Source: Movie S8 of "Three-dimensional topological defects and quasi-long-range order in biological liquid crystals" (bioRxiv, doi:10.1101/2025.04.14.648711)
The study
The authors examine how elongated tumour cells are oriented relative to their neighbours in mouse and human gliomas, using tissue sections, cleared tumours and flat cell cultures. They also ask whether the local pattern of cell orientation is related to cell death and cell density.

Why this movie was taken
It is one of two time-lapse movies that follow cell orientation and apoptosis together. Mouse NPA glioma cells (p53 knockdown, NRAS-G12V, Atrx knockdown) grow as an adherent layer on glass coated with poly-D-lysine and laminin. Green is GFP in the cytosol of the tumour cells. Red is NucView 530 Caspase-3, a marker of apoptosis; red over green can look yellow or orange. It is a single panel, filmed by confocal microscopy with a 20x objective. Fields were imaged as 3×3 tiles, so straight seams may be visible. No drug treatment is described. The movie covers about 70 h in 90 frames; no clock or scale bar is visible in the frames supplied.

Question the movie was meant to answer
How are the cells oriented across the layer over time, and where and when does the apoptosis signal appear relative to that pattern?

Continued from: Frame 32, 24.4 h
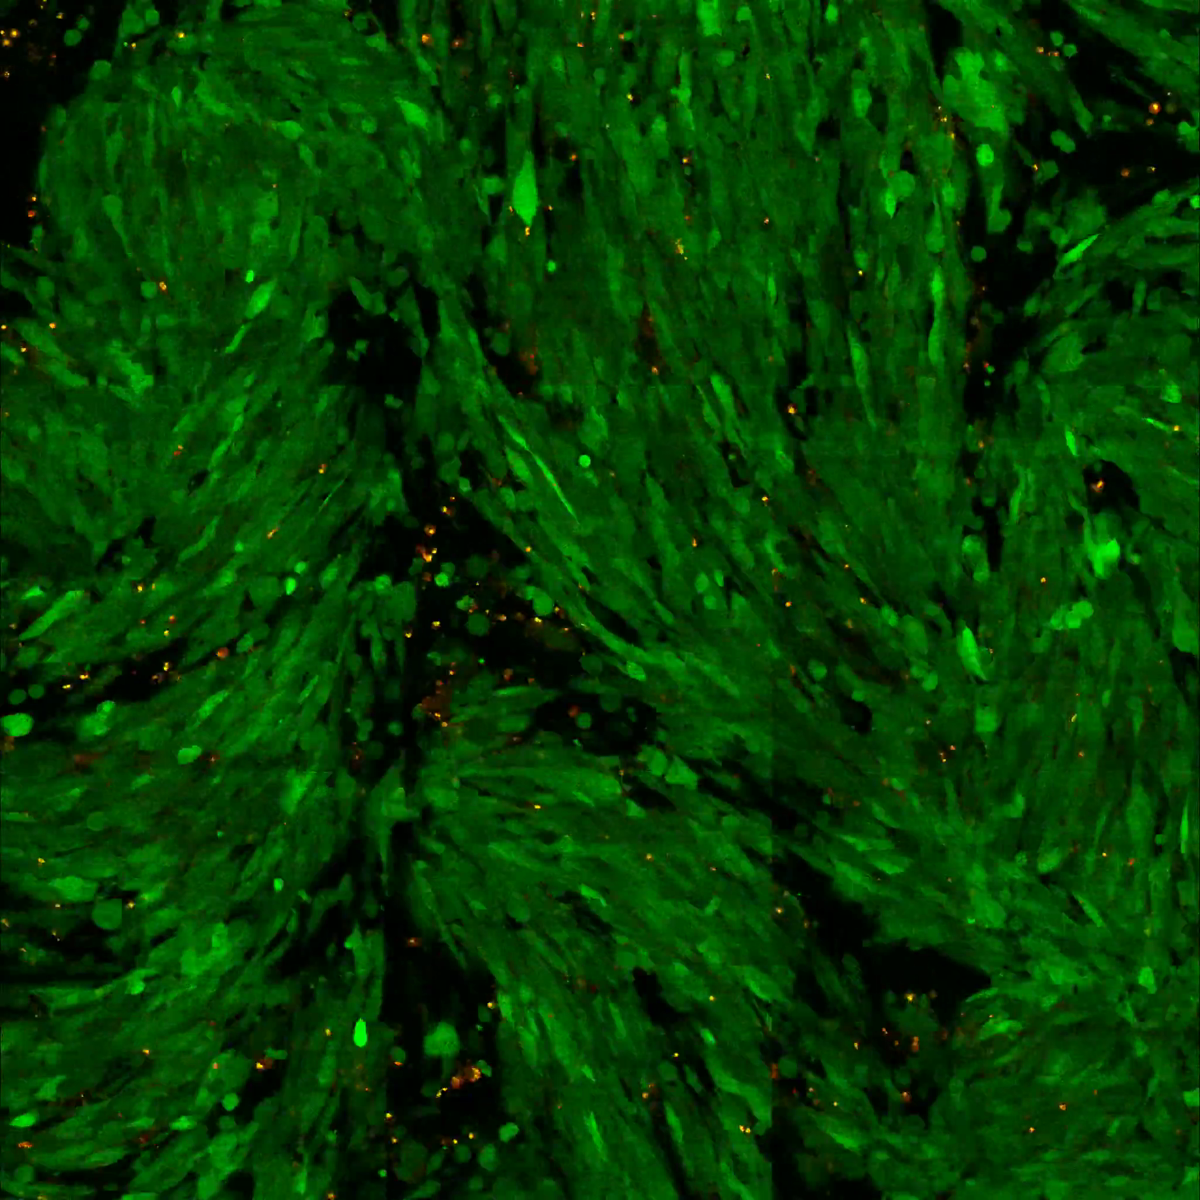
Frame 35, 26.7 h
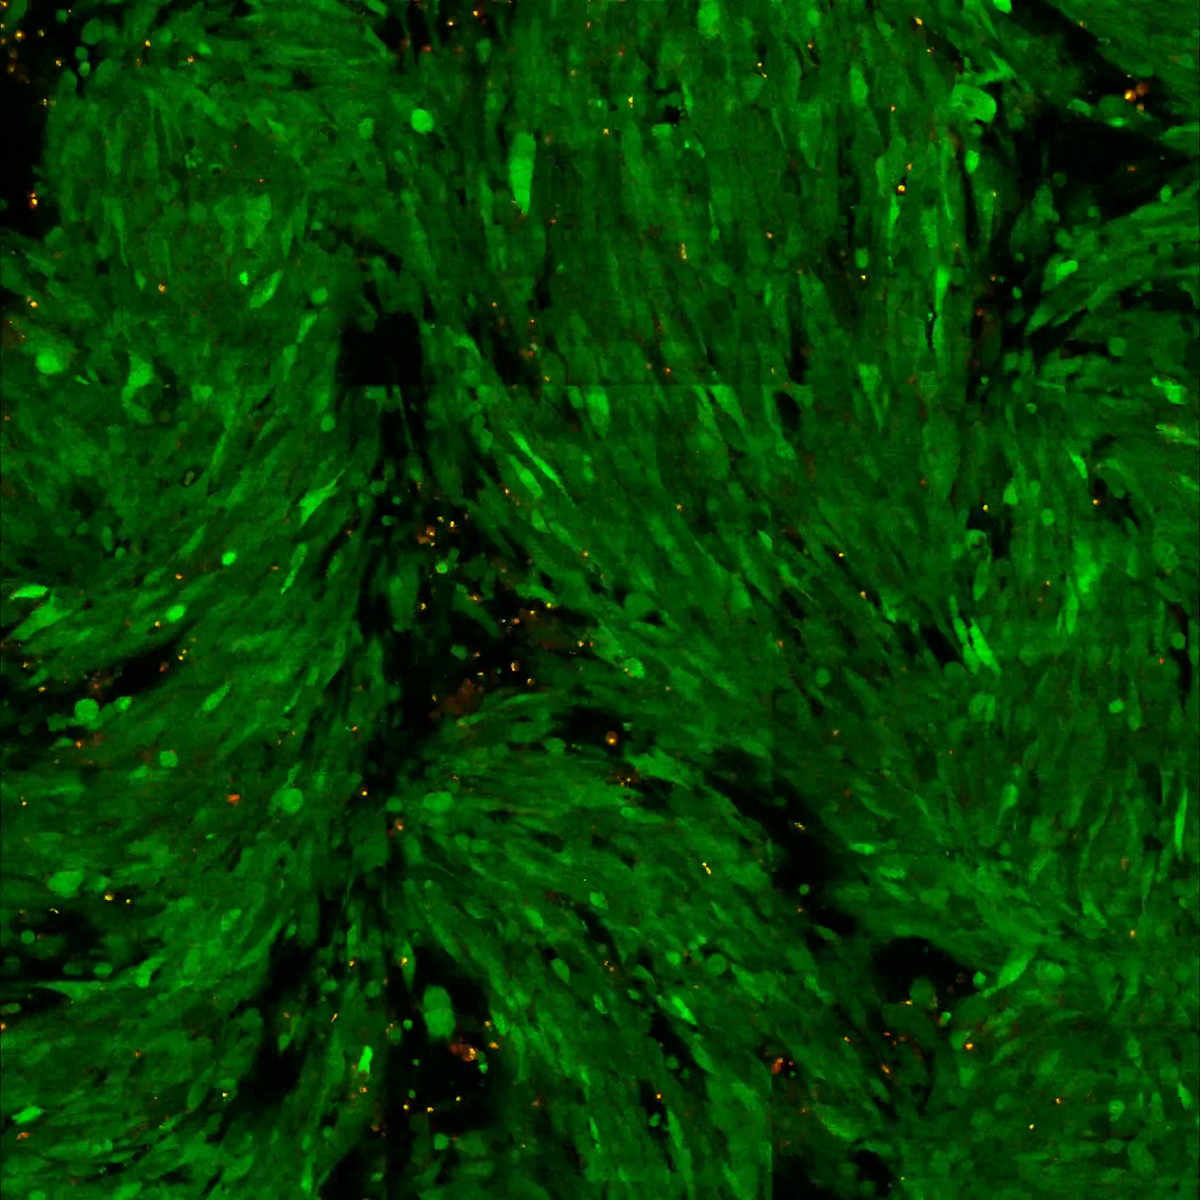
The glioma cells are now mostly closing space. At the fan-like convergence, the spread cell that bridged the split becomes star-shaped by 25.2 h, then slender cells fill in around it, so by 26.7 h the cleft just below the fan's tip is narrower and crossed by cells. Further down, the cleft stays open around one large GFP-positive cell, which changes shape beside persistent NucView debris. The lower-right cleft shrinks to a rounded hole, and a small right-hand gap fills by 26.0 h. Cells probably crawl onto free laminin, so these clefts need not be permanent.

The whorl meanwhile opens. Its circle is held by two comet defects, and the lower one moves away down and left, so the whorl's lower cells now run into the neighbouring left stream while arcs remain at its top.

Two NucView spots appear at the re-bridged fan tip by 26.0 h and persist: local death or debris carried in, at a junction that had already opened, so death there did not start the split. A NucView-only clump also lingers at the arch.

Rounded cells become fewer in the emptied patch, so their earlier increase was not steady accumulation; they may have respread, drifted away or left focus. The hole beside the whorl persists, its straight edges due to tile stitching.

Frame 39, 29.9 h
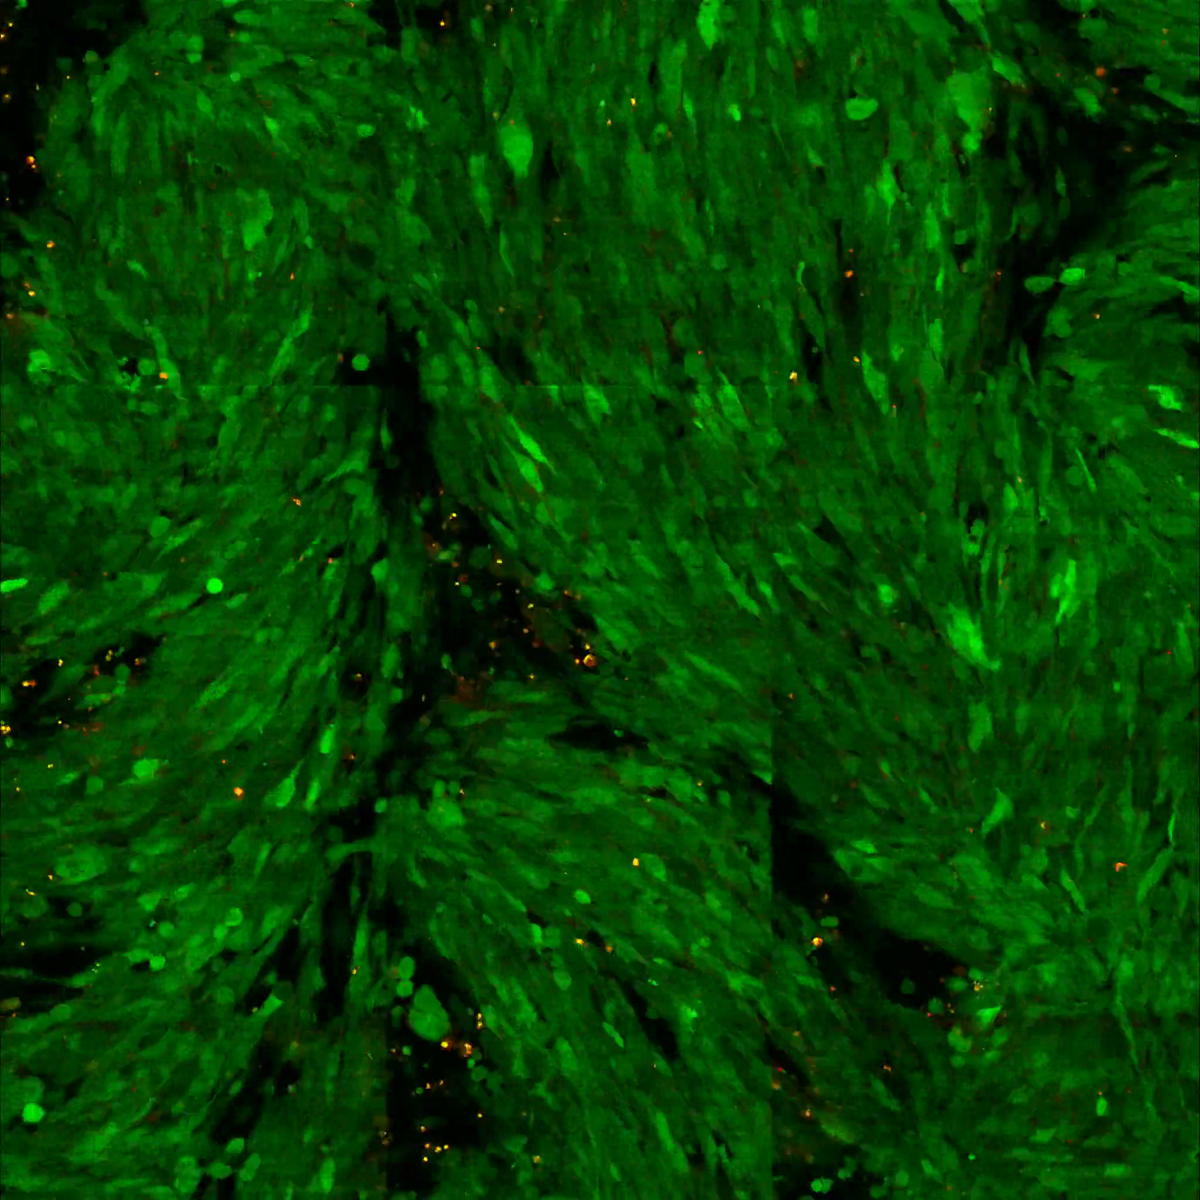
The glioma cells are clearing their domain boundaries again, so the previous interval's closure was only temporary. Below the whorl, cells withdraw until, by 28.3–29.1 h, the hole there extends into a slit that joins the debris patch. Long, smooth edges on both sides fit neighbouring streams pulling along diverging axes. At the fan-like convergence, the bridge thins and by 29.9 h a spread cell reaches across a reopened gap. In the lower-right layer, the rounded hole merges with the oblique cleft above it.

These openings gain little NucView signal along their advancing edges, again favouring traction and crawling over local apoptosis as their immediate cause. The fan-tip spots are gone by 27.5 h, so they were short-lived debris or left focus. Across the layer, compact NucView spots fall by about a quarter, so remnants are being cleared or lost faster than new ones form. They become sparser in the dense upper streams but remain clustered in the debris patch and clefts, perhaps because few neighbours there can engulf them. Yet one compact NucView body persists within the aligned left stream, so death is not confined to gaps.

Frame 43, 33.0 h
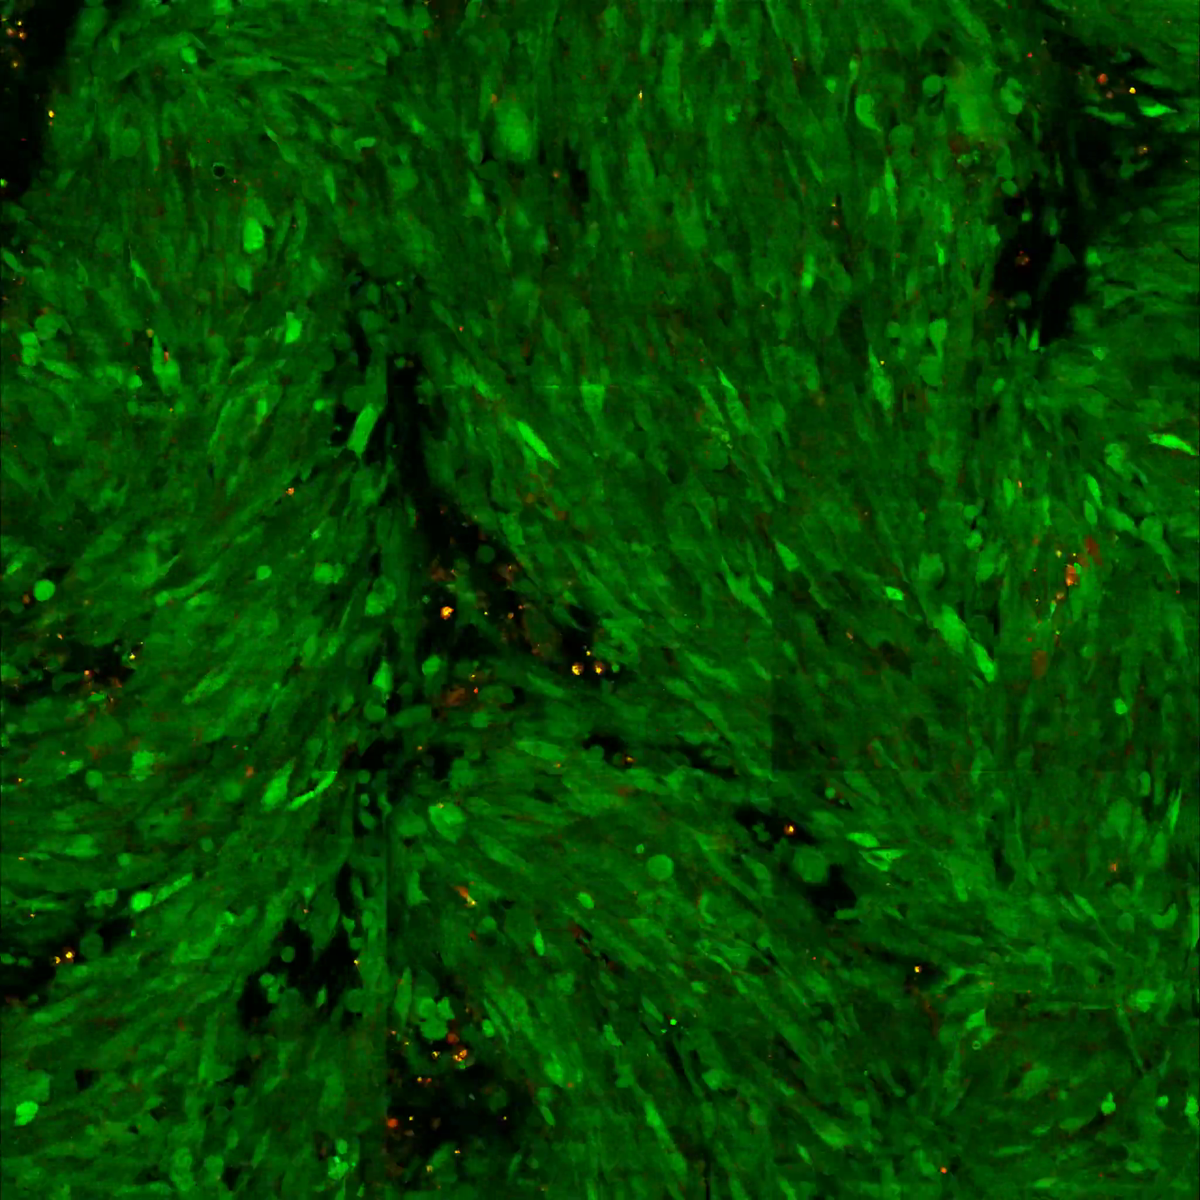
The glioma layer now shows one probable division and a small cluster of apoptoses, both among closely packed neighbours. Left of the fan-like convergence, a GFP-bright cell has rounded by 30.7 h, appears as a pair at 31.5 h and gives way to slender, elongated cell shapes by 33.0 h, without NucView. This fits mitotic rounding and daughters respreading along the stream, so some rounded cells are probably dividing rather than detaching.

In the dense right-hand stream, a GFP-bright elongated cell becomes compact by 31.5 h. Its GFP is then lost as NucView appears there at 32.2 h and strengthens into fragments by 33.0 h. A second, fainter NucView body lies beside it from 32.2 h and a third appears at 33.0 h, so neighbouring cells are dying together. Small holes lie a cell length or two away, but no gap precedes death at these sites, so low density there is not required. This contrasts with the layer as a whole, where compact NucView spots are now about half as many as at 22.0 h.

Elsewhere, cells cross the fan's upper split while the opening shifts down and left, and the upper-right cleft widens, again without much NucView at its edges. The lower-right cleft shrinks to small holes, but its abrupt narrowing by 31.5 h coincides with a tile-seam change, so cell migration may explain only part of it.

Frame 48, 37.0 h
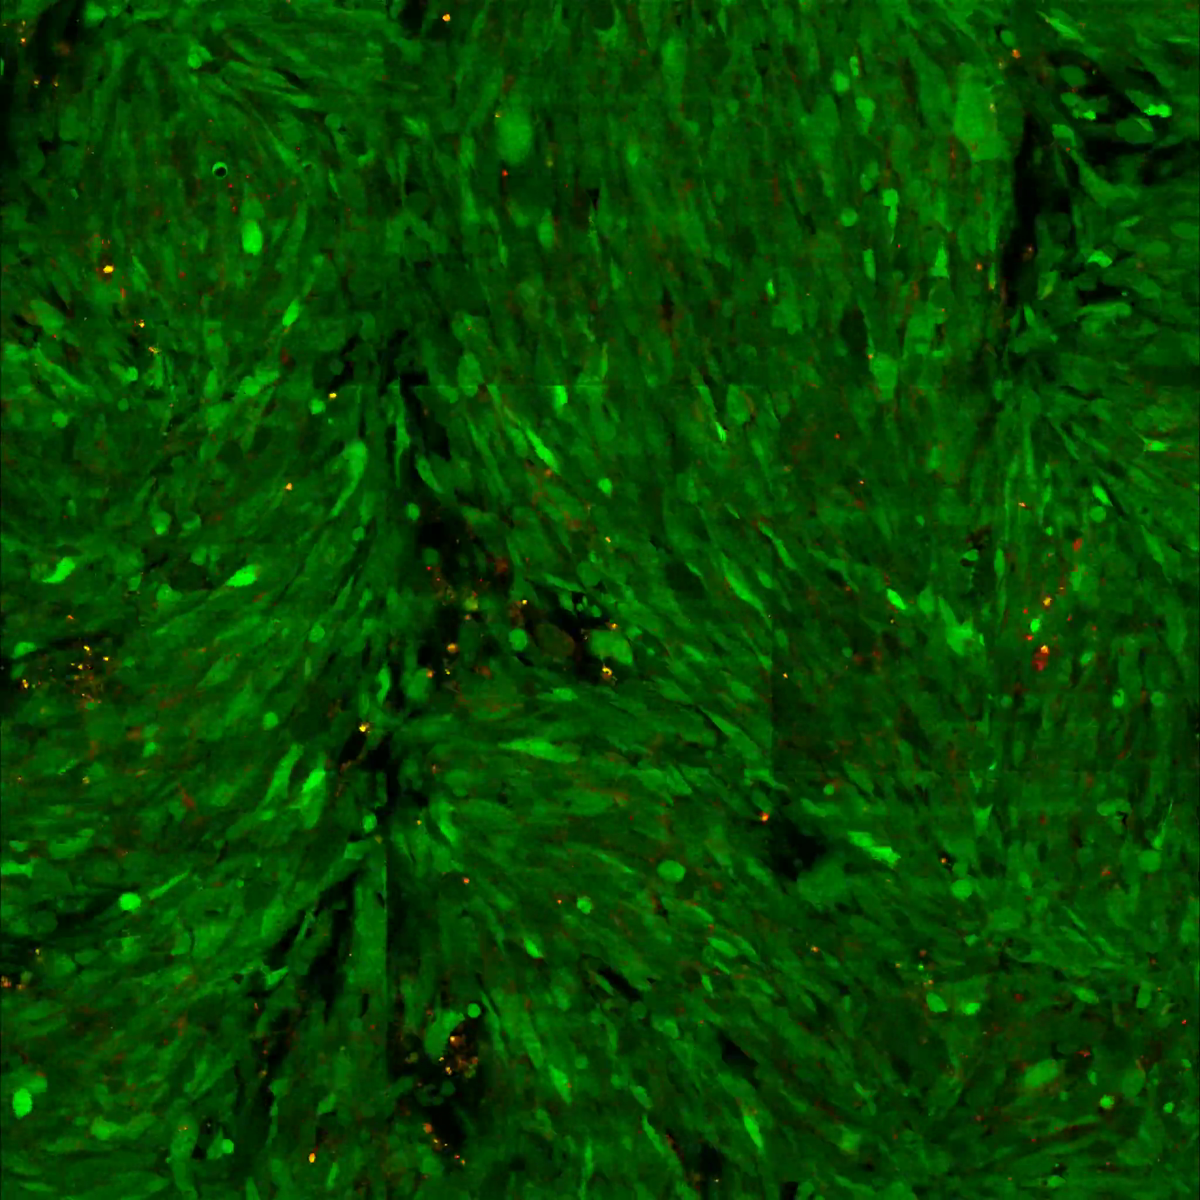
The glioma cells are mostly closing space again, this time around debris as well. Spread cells occupy much of the upper-right cleft, the left-edge clefts narrow, and elongated cells close the oblique slit below the main debris patch, so crawling probably did contribute to the lower-right closure at 33.0 h. Only small new gaps open in the lower layer.

The fan-like convergence remains the weak point. Rounded cells collect there at 33.8 h, a hole opens by 35.4 h with NucView specks at its rim, and slender cells narrow it by 37.0 h. Here local death or detachment may add to traction.

In the dense right-hand stream, the dying cell's fragments string out along the cells' axis and thin, while the two NucView bodies flanking them brighten by 33.8 h; the lower one is still bright at 37.0 h. Neighbours leave no lasting hole, consistent with rapid filling, perhaps with engulfment. New NucView spots also appear in the packed upper-left layer by 36.2 h, so death still occurs away from clefts. Compact spots stay few overall, but faint thread-like signal begins to show between cells across the layer. It does not look nuclear, so it may be debris or stray dye rather than fresh death.

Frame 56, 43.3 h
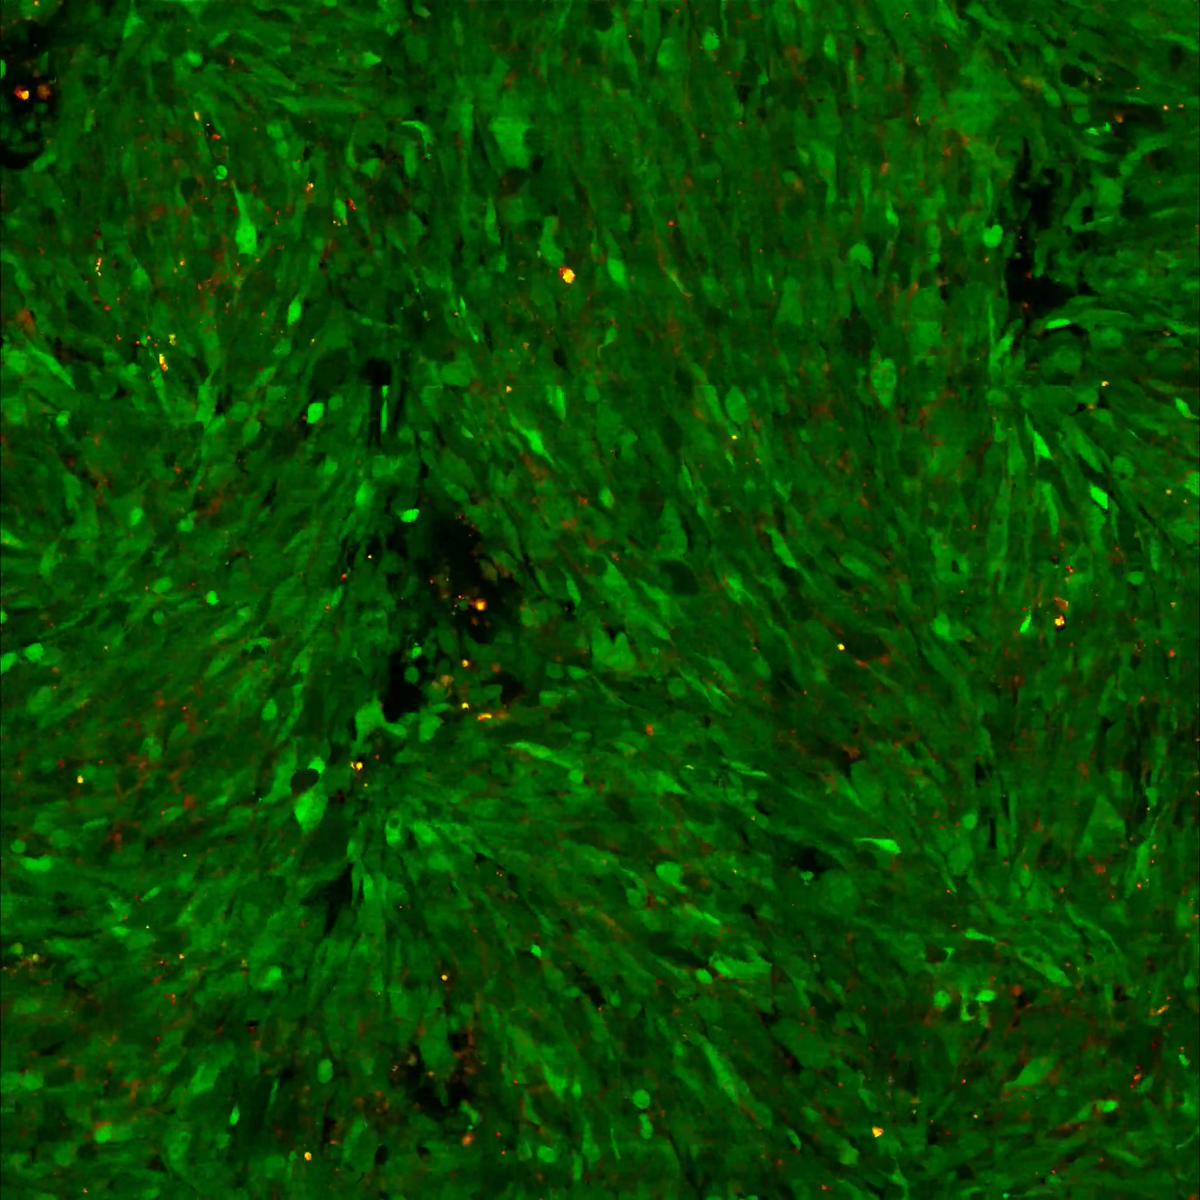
The glioma cells are concentrating their remaining free space around the main debris patch while closing clefts elsewhere. Cells occupy the patch's rightward arm and the oblique clefts below the fan-like convergence, whose elongated cells again radiate from a bridged tip. The lower debris hole enlarges by 40.1 h, then partly refills. Just above the fan, however, a rounded GFP-positive cell at 40.1–40.9 h gives way to small GFP bodies and a wider hole by 42.5 h, with NucView spots nearby. NucView also brightens inside the main patch from 40.9 h, so death or detachment probably now helps traction keep this weak point open.

Caspase-3 signal is rising again across the whole layer: compact NucView spots roughly double from 37.0 h, including in the former whorl and the packed upper stream, where a new bright body stands far from any cleft at 43.3 h. The thread-like signal between cells also spreads, so not all of the rise need be apoptosis.

In the aligned left stream, an elongated GFP-bright cell rounds from 37.0 h and bursts into GFP-bright fragments at 39.3 h. Remnants linger at 40.1 h, and by 41.7 h a small gap is left, without clear NucView. It may have died without detectable caspase-3 activity, so NucView may undercount deaths.

